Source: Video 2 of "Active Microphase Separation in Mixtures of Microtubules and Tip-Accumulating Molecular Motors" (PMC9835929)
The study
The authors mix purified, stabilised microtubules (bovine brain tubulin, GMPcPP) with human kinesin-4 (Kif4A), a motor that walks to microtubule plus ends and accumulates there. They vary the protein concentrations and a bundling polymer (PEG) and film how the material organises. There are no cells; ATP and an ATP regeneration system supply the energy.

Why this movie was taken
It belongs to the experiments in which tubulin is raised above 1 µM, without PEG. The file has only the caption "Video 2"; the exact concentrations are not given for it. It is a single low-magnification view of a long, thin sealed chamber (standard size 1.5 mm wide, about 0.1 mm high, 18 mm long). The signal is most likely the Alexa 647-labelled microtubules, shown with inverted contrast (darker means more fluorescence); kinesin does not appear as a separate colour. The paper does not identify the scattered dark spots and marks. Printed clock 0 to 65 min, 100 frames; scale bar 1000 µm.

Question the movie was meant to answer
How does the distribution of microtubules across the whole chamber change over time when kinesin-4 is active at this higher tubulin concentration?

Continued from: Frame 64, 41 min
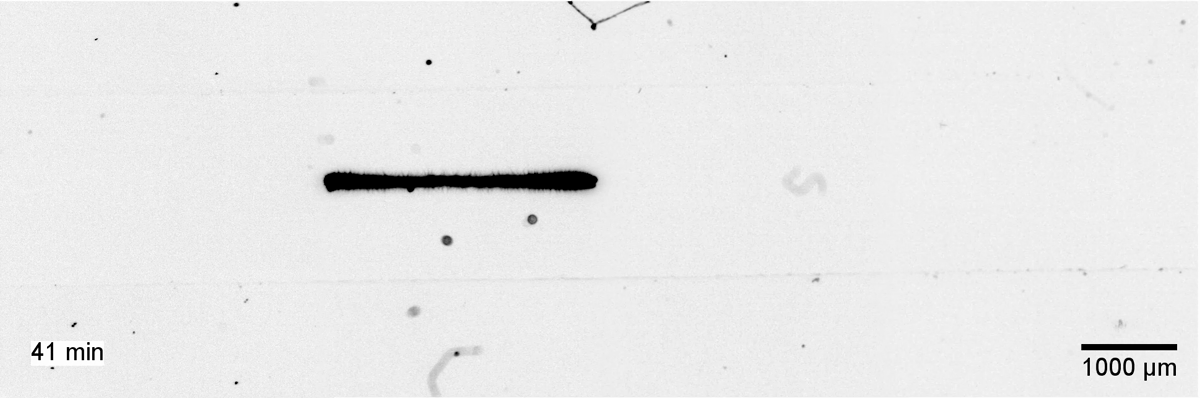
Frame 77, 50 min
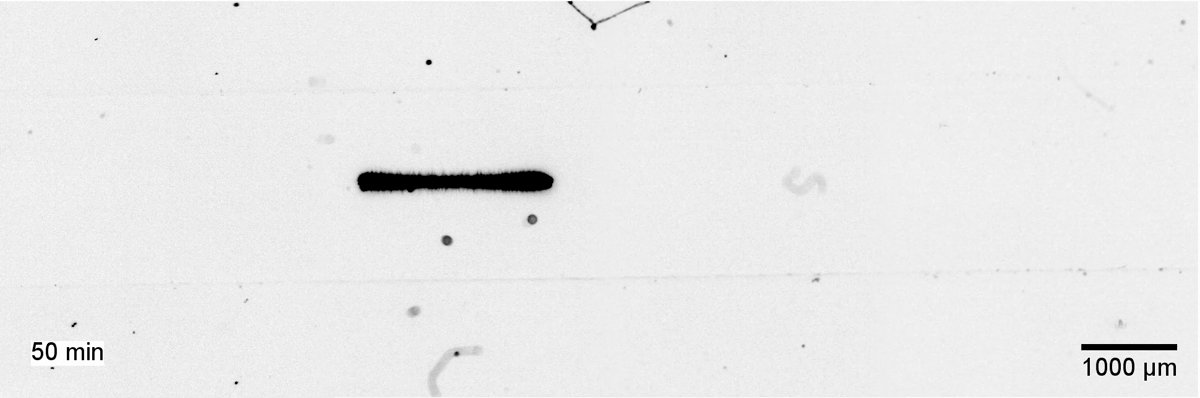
The microtubule bar is still contracting along its length with no stall, falling from about 2.9 to 2.1 mm. That is about 28%, at close to 4% per minute, perhaps slightly less late on, though within measurement error. The left end moves in at about 0.7 µm/s and the right at about 0.9 µm/s, slower because less material shortens between them. ATP and Kif4A links are therefore probably still sufficient.

The bar is widening, by roughly 10–15% in the middle (about 0.14 to 0.16 mm) and less at the right end, so it is becoming more even along its length. The stuck spot on the lower edge protrudes less, as though the edge had swollen past it. Densely packed microtubules may be displaced sideways or turned outward as the bar shortens, but brighter fluorescence spreading at the saturated edges could give part of the same appearance. Bristles persist on both edges, so the outward-pointing bundles or ends are not being pulled back in.

The bar's centre drifts about 50 µm left, perhaps from weak drag at the stuck spot or uneven contraction.

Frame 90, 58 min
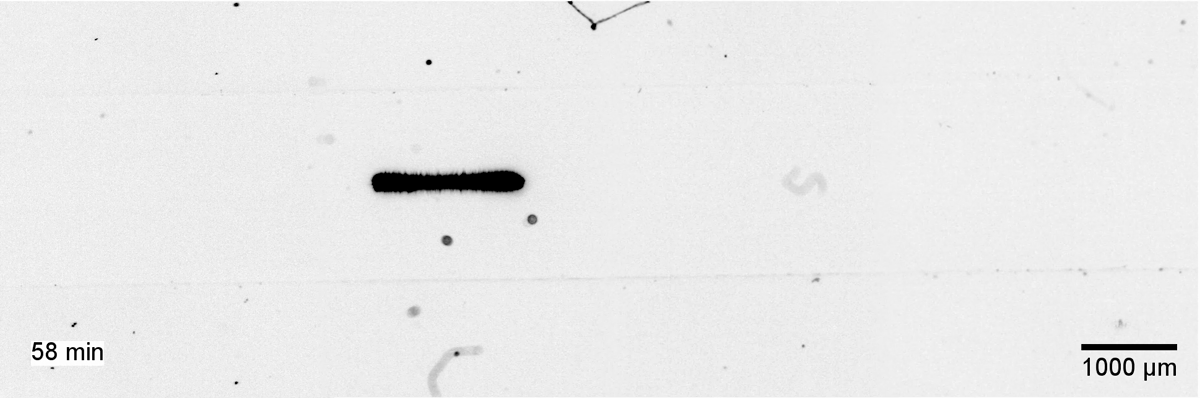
The microtubule bar is still shortening, but for the first time its fractional rate clearly falls. Length drops about 22%, from 2.0 to 1.6 mm, easing from over 3% to about 2.5% per minute, against nearly 4% before, so having less material left to contract no longer fully explains the slower ends. Dense packing probably resists the Kif4A links more strongly, or fluid escapes less easily. In dynein-driven networks in frog egg extract, contraction likewise slows toward a fixed final density that does not depend on motor activity (PMC4764591). Fading ATP or motor activity is also possible here, and length alone cannot separate these.

The ends move unequally. Until about 56 min the right end does most of the retracting while the left barely advances, putting the still point near the stuck spot; then the right nearly stops, the left speeds up, and the bar's centre shifts rightward. A weak attachment at the spot that then slipped would explain this, although local flow could too. The middle widens by about another 10%, to roughly 0.175 mm, while the right end no longer does, and the bristles persist.

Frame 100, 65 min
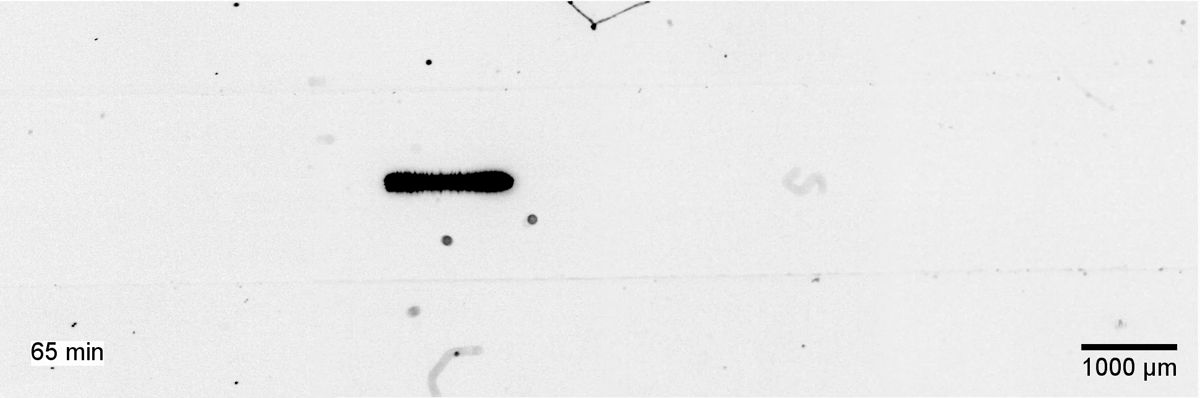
The microtubule bar is still contracting when the movie ends, though at the reduced rate. Length falls about 15%, from 1.6 to 1.36 mm, at roughly 2.5% per minute. Because the slowdown does not clearly deepen, rapidly failing ATP or Kif4A activity is less likely. Resistance from dense packing or slow fluid escape fits better, but neither is measured here.

The left end briefly retracts faster, then both ends move in nearly equally, at about 0.2–0.3 µm/s, around an almost fixed centre. That symmetry is expected of a free bar, so it supports a weak attachment at the stuck spot having released. The middle swells a little further, to almost 0.19 mm, and the bristles stay pointing outward.

Over 65 min, a sheet spanning much of the chamber has been gathered into one small bar, leaving no visible network elsewhere. Kif4A links probably did this in two overlapping stages, first mainly thinning the aligned network, then shortening it end to end.

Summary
Kif4A walks to microtubule plus ends and accumulates there, probably linking neighbours so that many small shortenings add up across one connected network. GMPcPP keeps the filaments stable, so transport rather than growth explains the redistribution.

At 0 min the microtubules form a channel-aligned sheet up to about 1.7 mm wide, drawn in from the probable walls. Until about 11 min it mainly thins, its middle losing about 15% of its width per minute, while the free right tip retracts at about 5 µm/s. By 13 min both ends are visible on a free network about 9 mm long and 0.22 mm wide, and dense clumps have formed at each end.

Thinning then fades and shortening dominates, at about 4% per minute until about 50 min. The clumps fuse into a solid, bristled bar, 4.1 mm long at 33 min, whose middle then slowly widens. Shortening eases to about 2.5% per minute, leaving a 1.36 mm bar at 65 min that is still contracting, with dense packing probably resisting.

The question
The movie answers this clearly for the visible distribution. Microtubules spread over much of the imaged chamber gather into one compact body, without breaking into separate asters or leaving visible network behind. The 0 and 7 min frames show thinning with the free end retracting. The 13 min frame shows both ends and dense end clumps, and the 33 and 65 min frames show a bar shortening between cleared regions.

It answers only partly how density changes, because the dark bar saturates, its height is unseen and the sheet initially extends beyond view. It does not show Kif4A's role, since motors are invisible and there is no motor-free or ATP-free control, nor the final state.

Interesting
1. Thinning is several times faster than shortening and then stops, while shortening continues. In the first 3 min the long middle thins with almost no shortening. Initial alignment, drag on a long body, or both could cause this. I am confident of the anisotropy, not its cause. Varying loading flow and chamber aspect ratio, with polarised imaging of alignment, would separate them.

2. Bristles stand almost perpendicular to the bar, faint by 24 min and clear by 33 min, and persist. Another of the paper's films shows tubulin-rich spikes pointing out from a kinesin-rich interior after such a contraction, so these are probably microtubules with plus ends gathered inside, rather than bundles buckled outward. I am sure of the bristles, moderately sure of this reading. High-magnification imaging with labelled Kif4A and polarity-marked microtubules would test it here.

3. From 33 to 65 min the bar's middle widens from about 0.13 to almost 0.19 mm, and the ends much less, while shortening slows. Tightly packed microtubules may be displaced sideways or turned across the bar. I am moderately sure, because glow from the saturated bar could exaggerate the width. Unsaturated confocal volumes would test the widening; adding ATP late would test whether fuel limits the rate.

